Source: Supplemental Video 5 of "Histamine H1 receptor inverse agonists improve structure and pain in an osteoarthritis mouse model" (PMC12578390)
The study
The authors look for drugs that activate FOXO transcription factors in cartilage cells, choose the antihistamine cyproheptadine, and test it in cultured human joint cells and in mice with surgically induced osteoarthritis. One part examines calcium handling between the endoplasmic reticulum (ER) and the cytoplasm.

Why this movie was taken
It is the no-drug control of a pair. TC28 chondrocytes (a cultured cell line) were pretreated with the solvent DMSO for 1 hour, then given 1 μM thapsigargin, which blocks SERCA, the pump that moves calcium from the cytoplasm into the ER. The companion movie uses cyproheptadine pretreatment instead. Single panel; green fluorescence reports intracellular calcium level (the indicator is not named in the text available). Live-cell imaging, played at 50x speed. No clock or scale bar is visible in the frames shown; the frame interval and the moment of thapsigargin addition are not stated.

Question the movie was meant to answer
Does the intracellular calcium signal of these cells change during thapsigargin treatment, and if so when, in which cells and for how long?

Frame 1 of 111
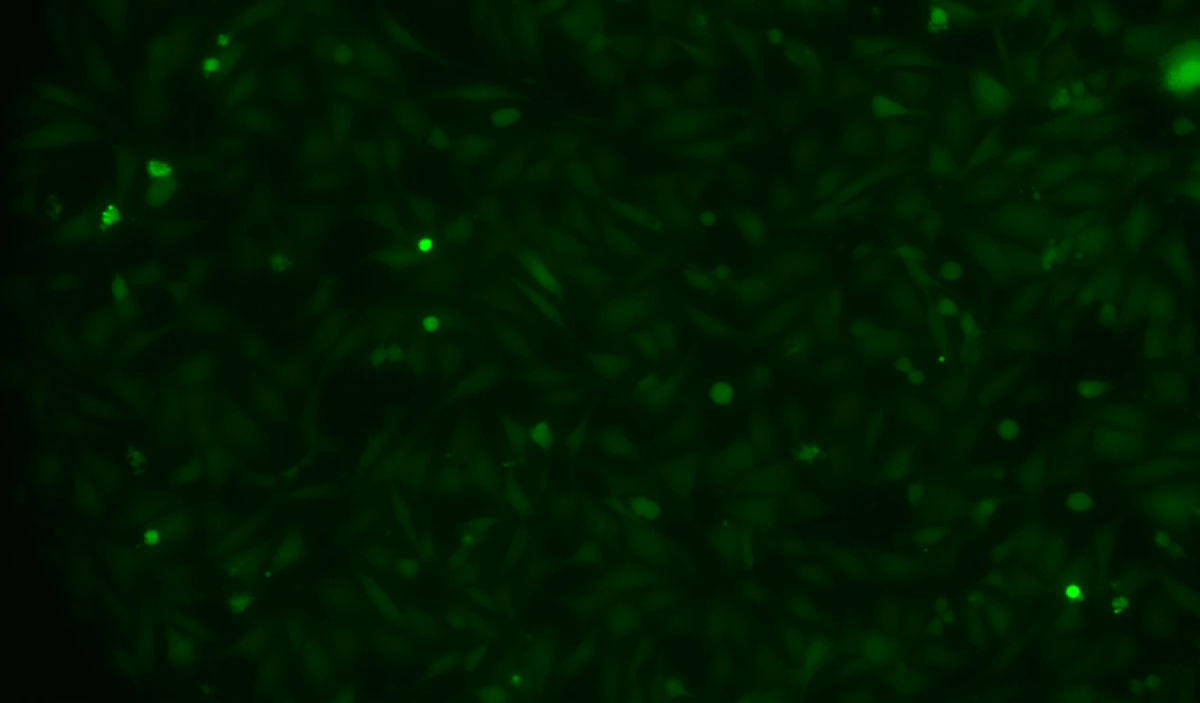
These TC28 chondrocytes appear to be holding cytosolic calcium low: the spread, spindle-shaped and polygonal cells of the near-confluent layer carry only a faint, fairly even calcium signal. In cells generally, resting cytosolic calcium sits near 100 nM, while the ER lumen holds roughly 100-800 μM [PMC10083479]. That gradient is a balance, with calcium constantly leaking out of the ER and SERCA spending ATP to pump it back, while plasma-membrane pumps and exchangers expel the rest.

Thapsigargin blocks SERCA and so unmasks the leak. The ER should drain into the cytosol, and in many cell types the ER sensor STIM1 then opens Orai channels, so that calcium entry from outside prolongs the rise. DMSO should leave this machinery intact, making these cells the reference for cyproheptadine.

A scattered minority is already much brighter, and it is mixed. The clumped, granular bodies are probably dying cells, but the smooth round ones could be mitotic or loosely attached and still alive, because a rounded cell looks brighter simply by being thicker or holding more indicator. Brightness in one frame therefore does not show that calcium control has failed. The modest differences among spread cells could likewise reflect uneven indicator content. This looks like a baseline, but one frame cannot exclude that thapsigargin is already present.

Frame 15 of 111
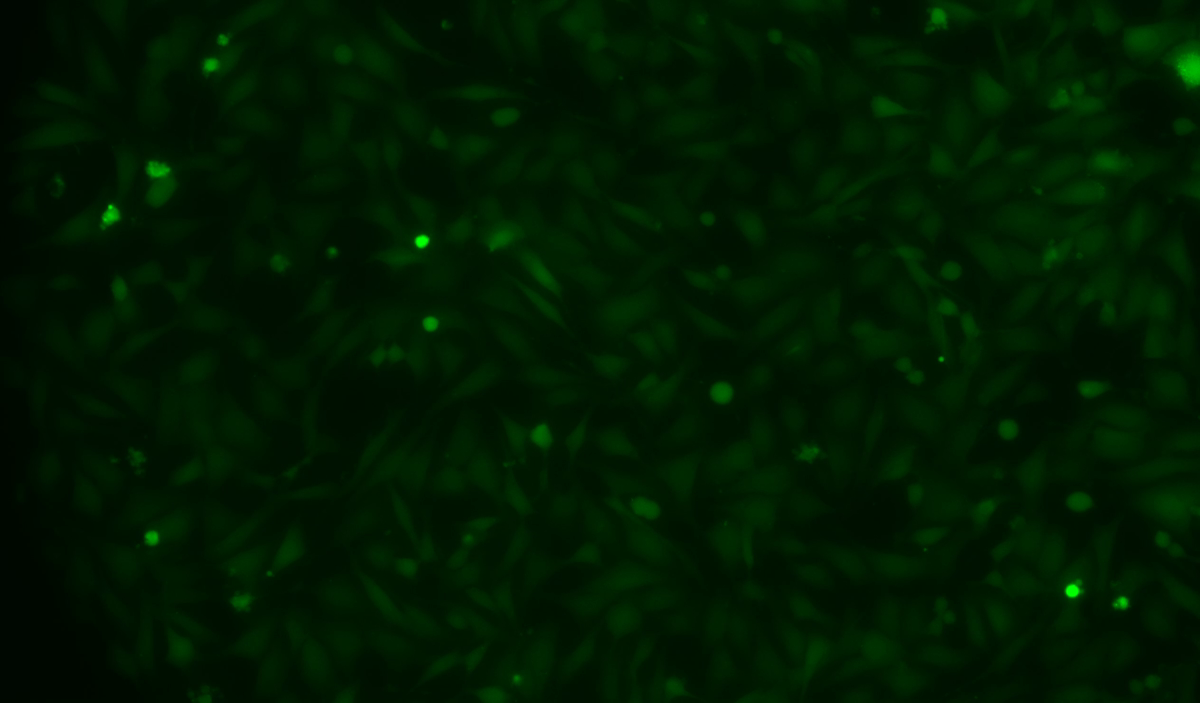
Individual chondrocytes are firing brief calcium transients while the layer as a whole stays at its low resting signal. In the dense upper-right sheet one spread cell about triples in brightness between frames 1 and 4 and has lost half of that gain by about frame 8. A close neighbour doubles between frames 7 and 9, and a cell near the middle of the layer rises from frame 10, peaks at frame 12 and is fading by frame 15. The fast rise and slower decay suggest channels opening, probably IP3 receptors on the ER or channels in the plasma membrane, followed by pumps clearing the calcium.

Such sporadic signalling is known in resting chondrocytes within cartilage [PMC5719003]. The decay shows that clearance works in these cells, but not that SERCA does it, since plasma-membrane pumps could. The two neighbours may be linked by released ATP or gap junctions, but one pair could be chance.

Thapsigargin probably arrives at about frame 12: the field jolts for one or two frames, a loose bright round cell is displaced and small floating bodies are swept in, as adding fluid would do. The same jolt comes at frame 12 in the paper's histamine movie, one frame before those cells respond. One cell near the upper right edge brightens from frame 13, perhaps stirred by the flow, but by frame 15 the layer has not risen, which fits a pump block that acts through slow leak.

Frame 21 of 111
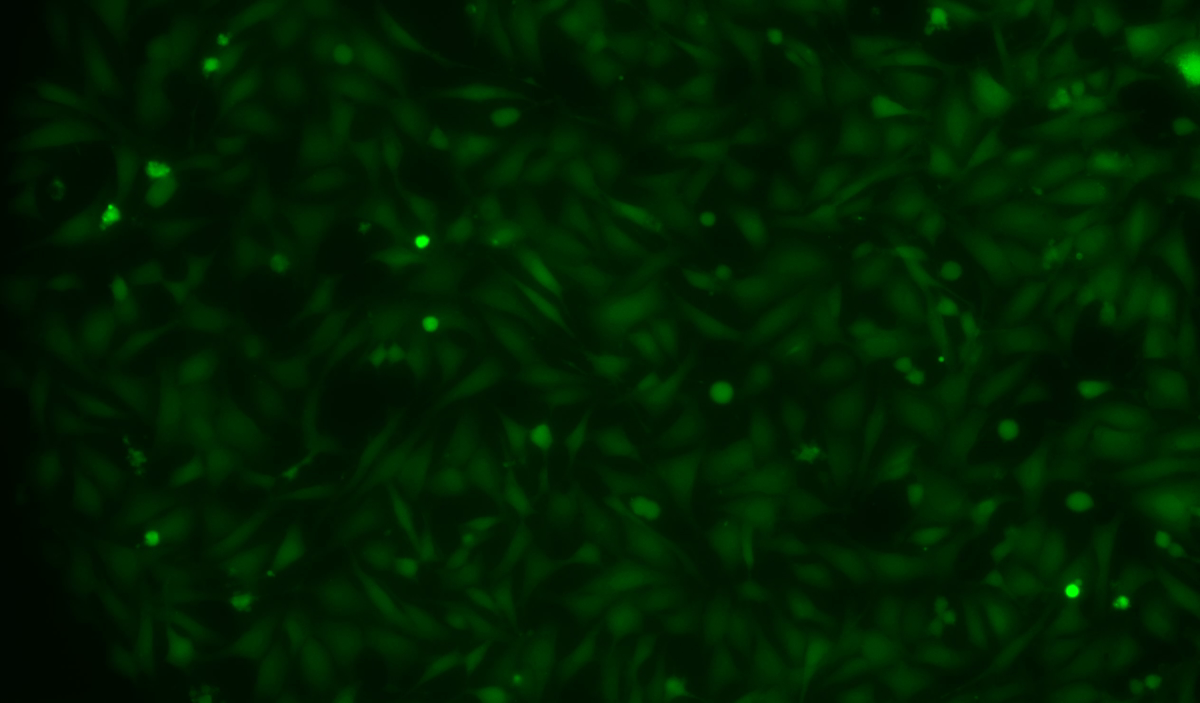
Chondrocytes across the whole layer are now raising cytosolic calcium together, probably because thapsigargin has reached them and the ER is leaking calcium that SERCA can no longer retrieve. The typical cell starts to climb at about frame 17 and is about 1.4 times its resting signal by frame 21. The start is shared: cells from one side of the field to the other pass the same threshold within about half a frame, so no wave spreads between them. This gradual, common rise differs from the isolated transients seen earlier. It suits a passive leak outpacing plasma-membrane export, whereas IP3-driven release usually jumps abruptly, as histamine makes these cells do within about three frames in the companion movie. In the solvent-only companion the layer does not rise at all over these frames. Store-operated entry may be starting to contribute, but the frames cannot separate it from ER release.

Many smooth rounded cells climb along with the spread cells, so they too still hold releasable calcium. The few brightest bodies change little, but they may be near saturation or no longer able to respond. The mid-layer cell that fired at frame 12 fades until about frame 18 and then joins the common rise, so it could still clear calcium until its own SERCA block, or the growing leak, overtook it.

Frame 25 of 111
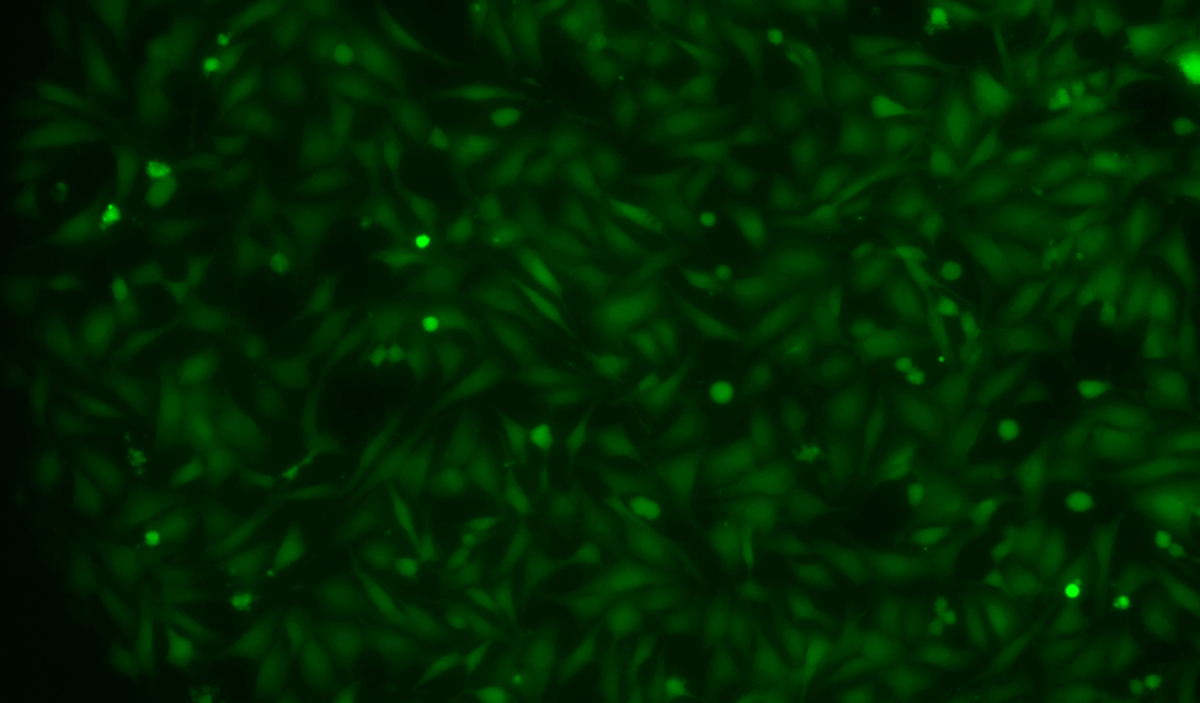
The chondrocytes are gaining cytosolic calcium faster than at any time so far, and faster than they can remove it. The typical cell goes from about 1.4 to about 1.7 times its resting signal between frames 21 and 25, with no plateau or reversal. Nearly every cell takes part, including those near the sparser edge and many smooth rounded ones; only the brightest compact bodies and some granular clumps change little.

The accelerating climb supports the idea of a shared SERCA block. Thapsigargin binds the pump almost irreversibly, so ER leak should persist until the store runs down, while plasma-membrane pumps and exchangers work harder as calcium rises. Neighbours differ in brightness but rise together, and no new isolated spike stands out. The ER is probably still emptying, perhaps with store-operated entry already adding calcium. Whether the signal later falls or holds will help separate a finite ER release from sustained entry. The cells keep their spread shapes, so the rise is not accompanied by visible rounding or detachment.

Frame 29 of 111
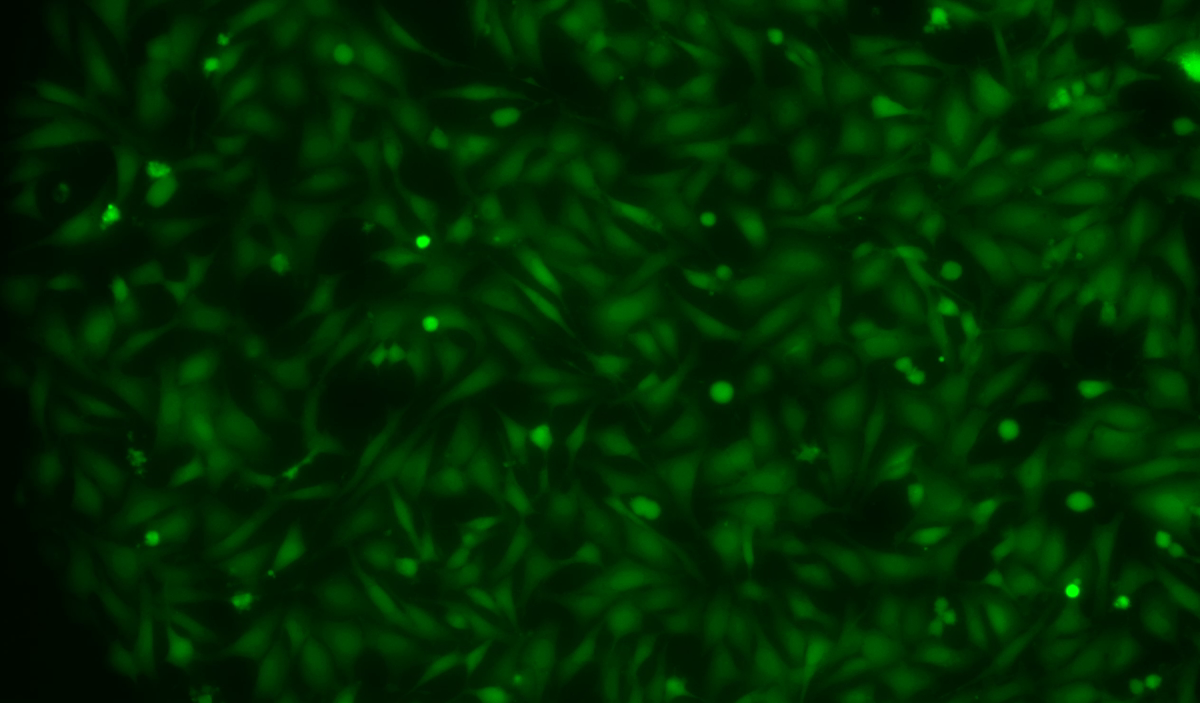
Cytosolic calcium is still climbing strongly across the chondrocytes, so leak and any entry still exceed removal by a wide margin. The typical cell reaches about twice its resting signal by frame 29. The gain is steady from frame to frame and only slightly slower than in the preceding few frames. It is shared by neighbours in the dense sheet, by cells bordering the gaps and by many smooth rounded cells, while the brightest bodies and some granular clumps change little. No single cell stands out with a new spike.

The slight slowing could mean that the ER's driving gradient is starting to shrink as the store empties, or that plasma-membrane calcium pumps, which calmodulin activates as calcium rises, are catching up. Indicator saturation is unlikely, because histamine drives the same cell line to about four times rest under what looks like the same imaging. There is no fall, so the cells have not yet cleared the released calcium, and store-operated entry could be helping to raise it. Their outlines remain spread and stable.

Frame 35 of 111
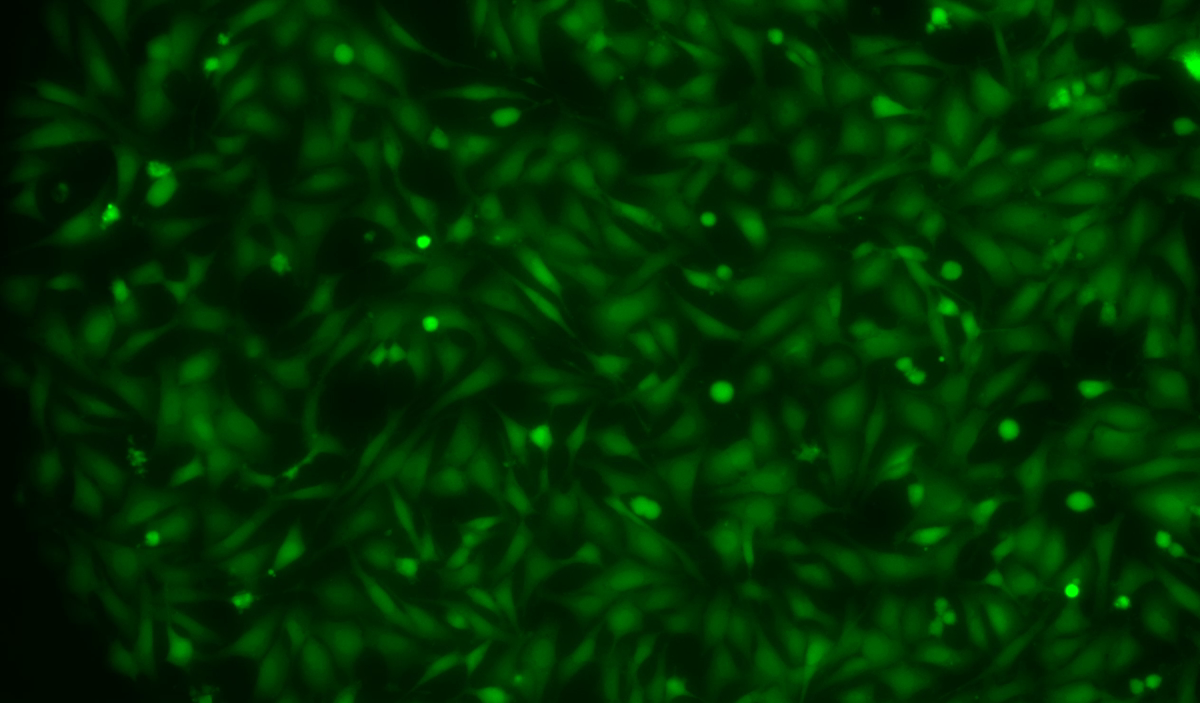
The chondrocytes are still gaining cytosolic calcium, but supply is losing its lead over removal. The typical cell rises from about 2.0 to about 2.4 times its resting signal between frames 29 and 35, roughly a fifth of the whole climb from rest to the layer's peak, and each frame adds about two thirds of what it did in the preceding frames. Cells of the dense sheet, the sparser edge and the smooth rounded class all share the gain, and no cell fires a distinct new transient.

A slowing rise means that calcium supply and removal are converging. With SERCA presumably blocked, plasma-membrane pumps and exchangers are probably catching up with an ER leak that weakens as the store empties, plus any store-operated entry. There is no plateau yet, so the frames cannot say whether the signal will hold or fall.

The spread cells keep their shapes. One small rounded cell beside a gap, left of the middle, already uneven in outline, brightens and pushes out a small lobe. It may be blebbing as it dies, but a single already-rounded cell cannot be tied to thapsigargin.

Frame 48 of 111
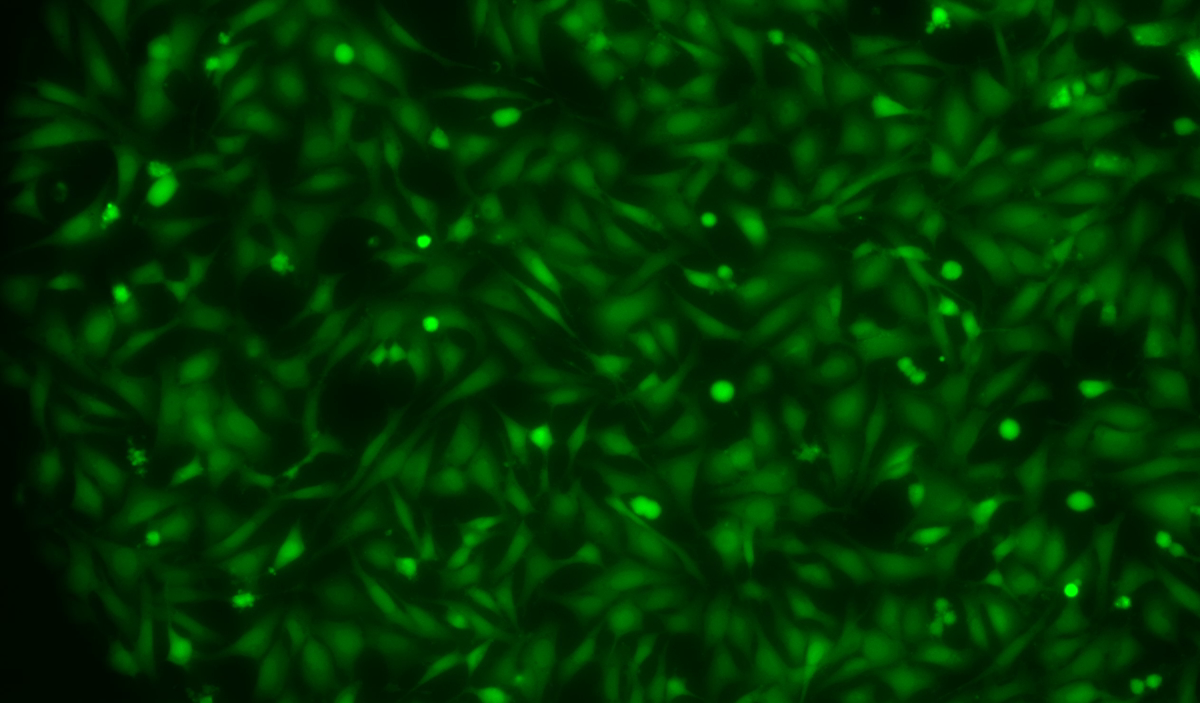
The chondrocytes bring cytosolic calcium close to a steady high level: the typical cell rises from about 2.4 to about 2.6 times rest between frames 35 and 48. Most of that gain comes before about frame 44, after which the layer is nearly flat. Supply and removal therefore come into near balance only at the end of this stretch. If SERCA is blocked, a finite ER store should be draining away, so continued high calcium leans toward entry from outside, probably through Orai channels. In thapsigargin-treated HEK-293 cells, long plateaus appear only when external calcium is present [PMC10083721]. Slow ER leak with weak export remains possible here, as frame timing is unknown.

A few cells depart from the common course. The smooth rounded cell of a compact pair near the left edge brightens much further, while its granular partner barely changes. A spread cell near the upper right edge pulls in its margin after about frame 40 and becomes compact, brighter and granular. That contraction could follow its own calcium rise, or simply concentrate the indicator as the cell thickens. Many smooth rounded cells gain too. Other spread cells keep their shapes, showing no visible injury from the rise so far.

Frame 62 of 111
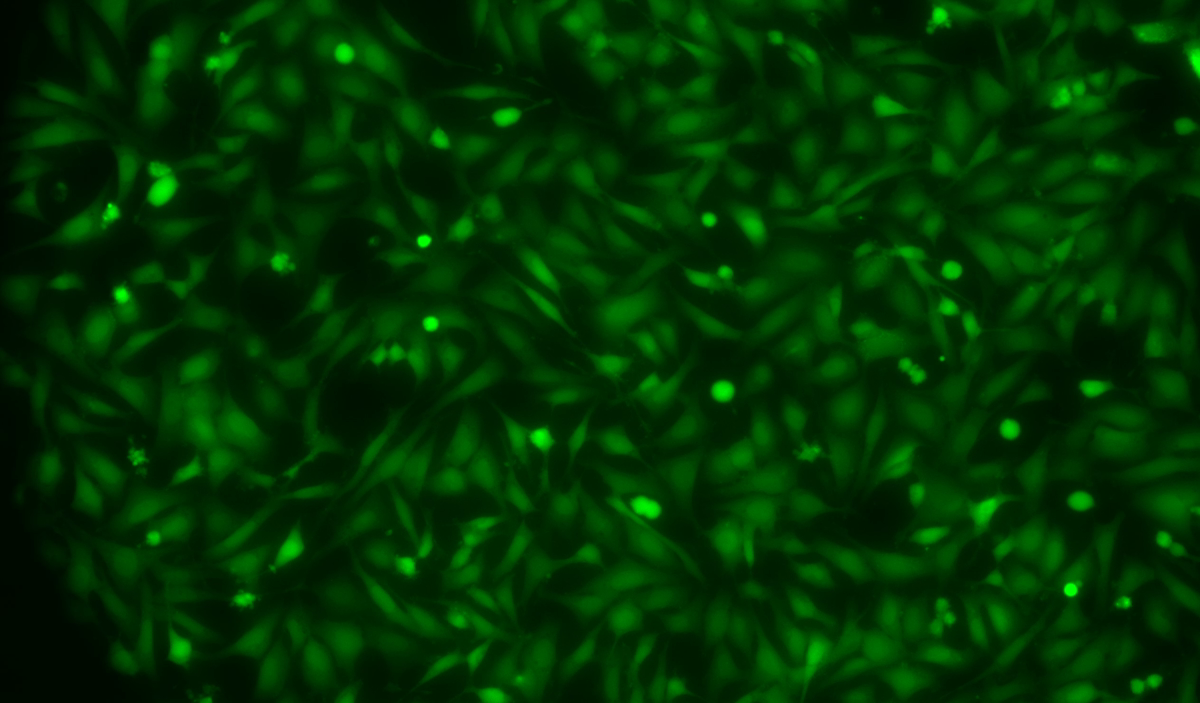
The layer as a whole passes its calcium peak, at about frame 51, and then export starts to run slightly ahead of supply. By frame 62 it has lost only about 6% of its rise, but the cells no longer act alike. In the dense right-hand sheet nine in ten cells are falling, and those nearest the edge have already given up about a fifth of their rise. Toward the left more than half are still gaining. The change is gradual everywhere, with no sudden drop and at most tiny extra bumps in single cells.

If SERCA remains blocked, the ER cannot be taking this calcium back, so plasma-membrane pumps and exchangers are probably exporting it as the leak from a draining store wanes. This slightly weakens my earlier lean toward steady Orai entry, although entry partly inactivated by calcium could still hold the signal up. Photobleaching alone cannot explain the pattern, because neighbouring regions of the same field move in opposite directions. The cells probably differ in how strongly they export calcium or how long entry persists.

The smooth cell of the compact pair near the left edge is still brightening, as is an angular spread cell toward the lower right. Most spread cells keep their shapes.

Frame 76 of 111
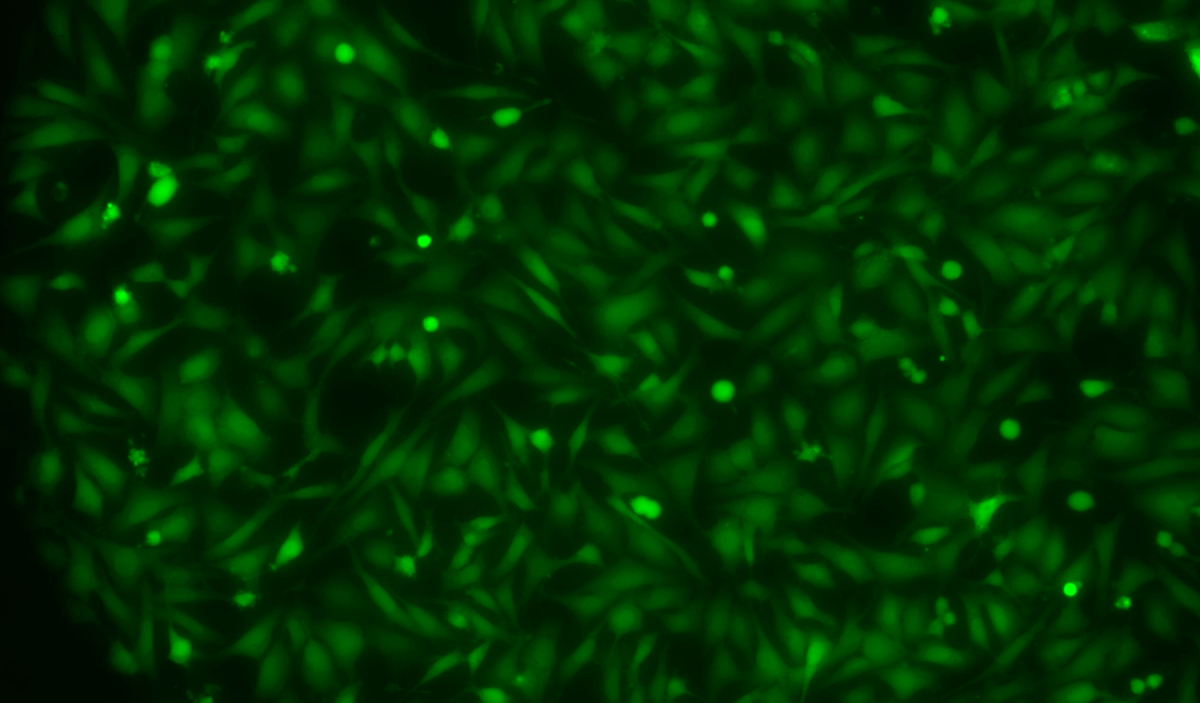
The chondrocytes are now losing cytosolic calcium almost everywhere, with export running ahead of a dwindling supply. Nine in ten cells fall between frames 62 and 76, and the typical one drops from about 2.6 to about 2.3 times rest. The right-hand sheet leads, with cells at its edge down to about half of their rise, while the left side has only just turned over. No wave or abrupt drop appears.

The slowness is informative: before the shared rise, a single firing cell lost half of its gain within about four frames of its peak, whereas after 25 frames of decline the layer has lost only about a fifth. That fits cells that can no longer refill the ER and rely on plasma-membrane export, against residual leak or some store-operated entry. It does not prove SERCA block, because prolonged supply alone would also slow recovery.

Smooth rounded cells dim too. In the solvent-only companion the signal slips only about 4% between frames 48 and 76, against about 12% here, so photobleaching can account for perhaps a third of the loss and the rest is probably a real calcium fall. One angular spread cell toward the lower right stays bright instead. Most spread cells keep their shapes, with no visible sign of new death.

